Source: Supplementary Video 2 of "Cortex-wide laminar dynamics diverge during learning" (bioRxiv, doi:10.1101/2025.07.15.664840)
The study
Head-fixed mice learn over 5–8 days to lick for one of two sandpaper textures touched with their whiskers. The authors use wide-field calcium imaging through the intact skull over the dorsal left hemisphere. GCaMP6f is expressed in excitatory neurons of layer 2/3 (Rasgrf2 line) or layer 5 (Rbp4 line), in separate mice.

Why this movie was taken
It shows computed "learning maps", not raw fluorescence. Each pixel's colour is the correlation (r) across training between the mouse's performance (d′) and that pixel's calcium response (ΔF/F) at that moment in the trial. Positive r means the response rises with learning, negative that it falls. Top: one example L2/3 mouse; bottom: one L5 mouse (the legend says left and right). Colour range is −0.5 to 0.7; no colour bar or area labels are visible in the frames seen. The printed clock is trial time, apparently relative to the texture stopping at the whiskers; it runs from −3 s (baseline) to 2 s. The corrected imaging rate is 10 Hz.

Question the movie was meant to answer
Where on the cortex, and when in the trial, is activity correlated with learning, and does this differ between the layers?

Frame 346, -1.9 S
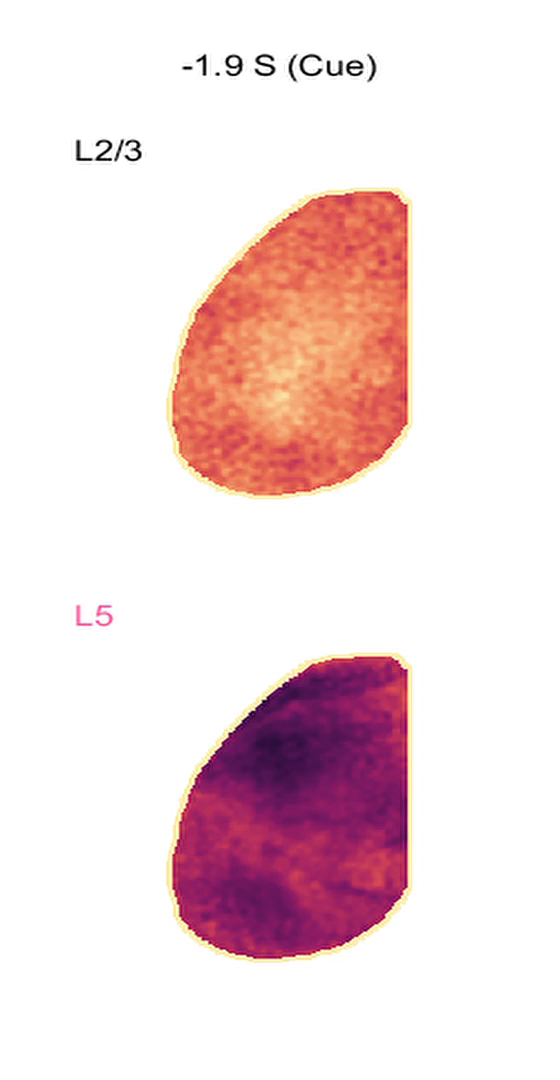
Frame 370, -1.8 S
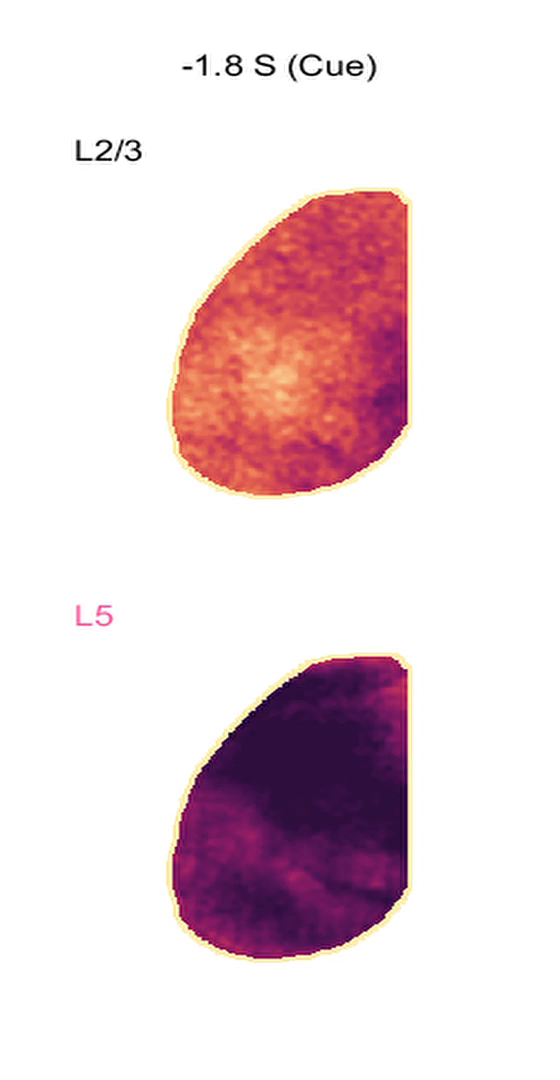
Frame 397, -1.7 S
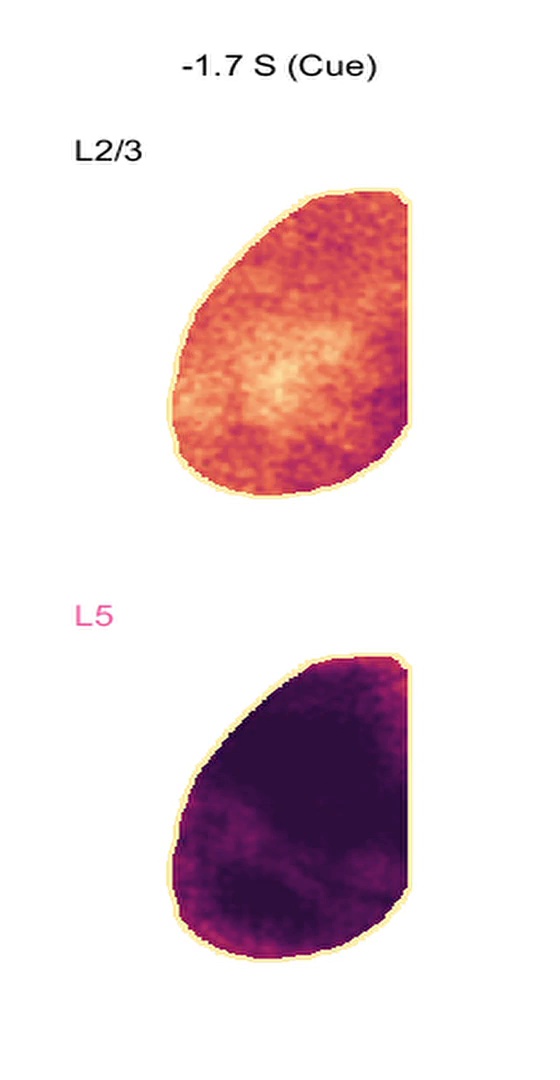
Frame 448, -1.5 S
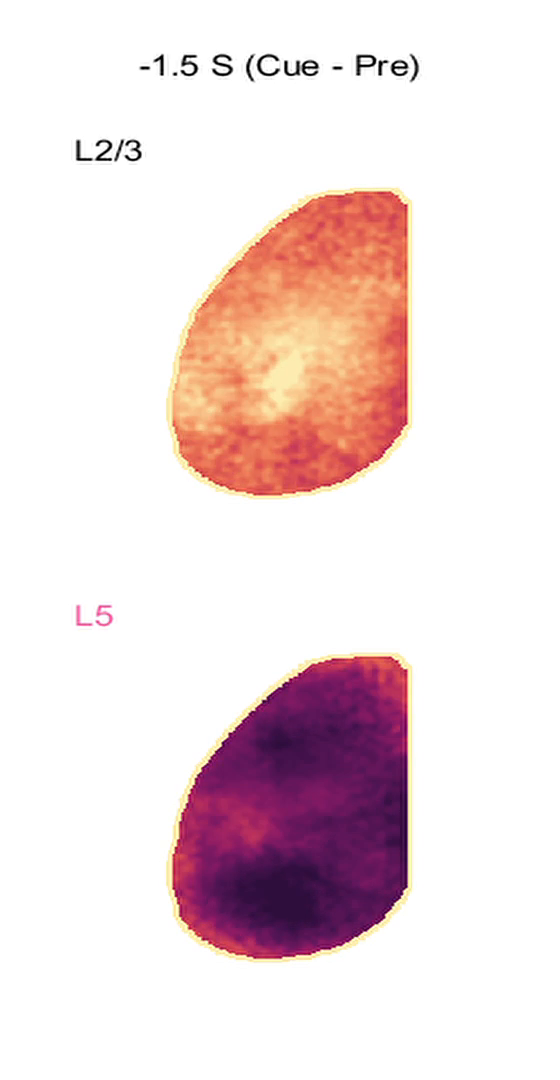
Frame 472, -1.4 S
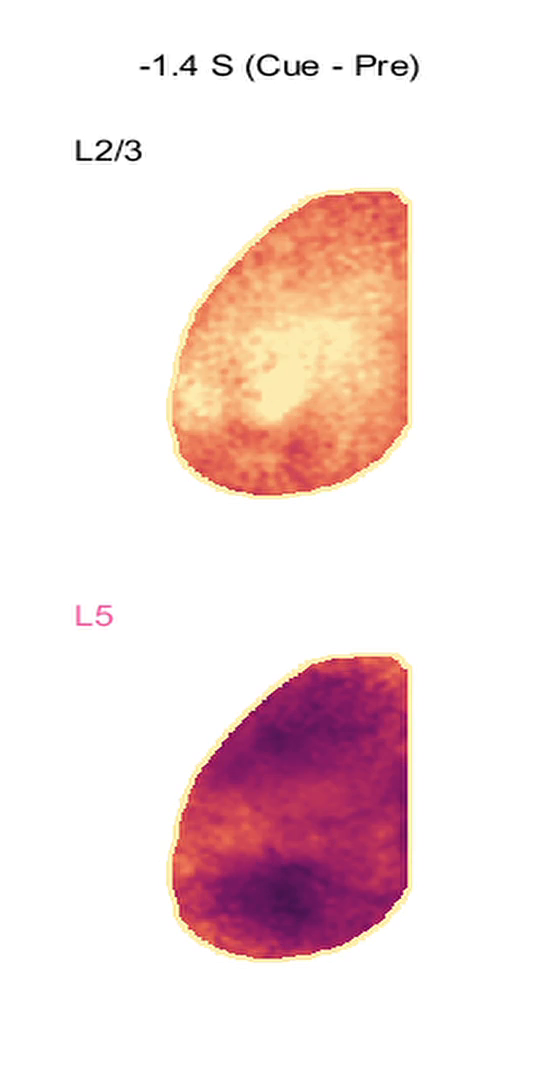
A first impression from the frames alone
Frontal-motor L5 reverses its link to learning within one trial, and most of the reversal accompanies touch. Seen: frontal-motor L5 is at or near the scale's floor at -1.8 to -1.7 s, still low before touch, moderately positive when the texture stops and near the ceiling at 1.4 s. The medial part turns positive before the anterolateral part. Inference: the same territory may learn less cue-evoked startle or premature movement early and more whisking, choice or lick preparation later. Different L5 output classes (for example intratelencephalic and pyramidal-tract cells) could supply the two phases, because the Rbp4 line labels several types. A fixed change in indicator brightness would not reverse sign.

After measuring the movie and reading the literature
Learning quiets then boosts motor cortex each trial
In one mouse, deep-layer motor cortex responded less to the start sound as the animal learned but more as the texture arrived; the paper already plots this reversal, and the mice's own movements change in much the same way.

What cannot be tested comes first. Cause is open: movement and licking cannot be regressed out of these finished maps, no cell class or silencing data exist here, and the movie shows one L5 mouse.

As that mouse learns, its frontal cortex responds less to the start sound and more as the texture arrives. All 15,076 frontal pixels switch from negative r at -1.7 s to positive at 1.4 s; none does in the L2/3 example. The frontal mean goes from -0.44 through zero at -0.8 s to 0.49 at texture stop and 0.67 at 1.4 s. Both ends are clipped, but the naive/expert activity movie, probably the same mouse, repeats the crossing times.

The reader's order is right; the timing is half right. M1 turns positive at -1.3 s, ALM at -0.2 s, and ALM is later in 200 of 200 shifted measuring spots. By -0.4 s M1 has made 88% of its rise and ALM 30%; 65% of frontal pixels have made at least half. Medial reversal therefore runs ahead of touch; the anterolateral part fits it.

Changed movement is the likeliest explanation, inferred at about 55%. Experts move more late in the trial in 7 of 7 L5 mice, and less at the cue clearly in 5 of 7, marginally in 2 (by eye). Expert L5 motor cortex follows movement at about r = 0.8. Against it, 6 of 7 L2/3 mice show the same cue drop, yet the L2/3 example does not reverse; and one movement variable would not delay ALM by a second. A lick-specific late phase is weakened: expert L5 motor responses are at least as large in correct rejections.

Separate output-cell classes are untested and not needed, since M2 reverses in both layers (group means, seven mice each). The floor-level M1 cue dip is also stronger here than in the group, where it is not significant.

The paper reports the essentials: abstract, Discussion, Fig. 3 maps and M1 trace, Fig. 4a and Supp. Fig. 4 M2 traces. The nearest independent paper, PMC8285666, ties a similar early-down, late-up change largely to anticipatory movement; PMC7142160 reports reduced early licking in this task. Left over is a one-second medial-to-anterolateral lag in one mouse. Verdict: real, already in the paper.

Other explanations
1) Learned L5 suppression then motor planning beyond movement (the authors' reading). For: significant group L5 cue decrease in S2 and RL, L5-weighted example. Against: not separated from movement; M1 cue dip not significant in the group. About 30% as the main cause; may coexist.
2) Lick or choice preparation supplies the late phase (part of the reader's inference). Against: expert L5 motor responses late in the trial are at least as large in correct rejections, where no lick is made in the response window, as in Hits (Supp. Fig. 6b); motor AUC falls below 0.5 late (Fig. 7b). This weakens a lick-specific reading; early licks were allowed, so it is not excluded. About 5%.
3) IT versus PT cells supply the two phases. For: the line labels L5A and L5B; IT and PT differ in frontal choice signals (PMC9991922). Against: untested, and not required, since M2 in L2/3 reverses too. About 5%.
4) Display clipping or colour artefact. Against: dF/F repeats sign and crossing times. About 2%.
5) Haemodynamic or indicator drift. A fixed gain change cannot reverse sign; 405 nm subtraction used. About 3%.
L5-specific reversal is not supported at group level: M2 does not differ between layers, and the layer similarity index is significantly positive for M2 and ALM, positive but n.s. for M1 (Fig. 4c).

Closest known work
Nearest is the source preprint 10.1101/2025.07.15.664840 (opened): same data, reports and plots the reversal. Left as new: only the roughly 1.1 s medial-to-anterolateral lag, in one mouse.
PMC8285666, Esmaeili 2021 (opened, passages): nearest independent paper. Learning adds a transient early reduction in orofacial sensorimotor cortex, then widespread delay activity largely explained by anticipatory movement, with focal frontal activity left; experts move less early and lick/jaw more later. Differs: whisker cue, earlier and more local suppression, no layer separation in the passages read.
PMC7142160, Gilad 2020 (opened, passages): same task, L2/3 only; early association-cortex suppression, movement rising with learning, licking reduced in cue/pre and higher during the stimulus. No L5 frontal reversal.
PMC9991922, Musall 2023 (opened, passages): IT and PT differ in ALM and medial motor choice signals; not learning maps.

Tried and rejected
Generic palettes (inferno, magma, plasma, rocket, flare) did not fit; a matter-type map did. Clipping or the r measure as the source: rejected. ROI placement as the source of the lag: rejected. 'Most accompanies touch': rejected for medial motor cortex and for the frontal mean. L5 specificity: holds in the example pair, fails for M2 in the group. A lick-specific late phase: weakened by CR trials. Movement reversal in every mouse: not clear in 2 of 7 L5 and opposite at cue in 1 of 7 L2/3. Not possible here: movement regression, per-mouse learning maps. Searches found no other L5 version; the search covers titles and abstracts of open papers only.

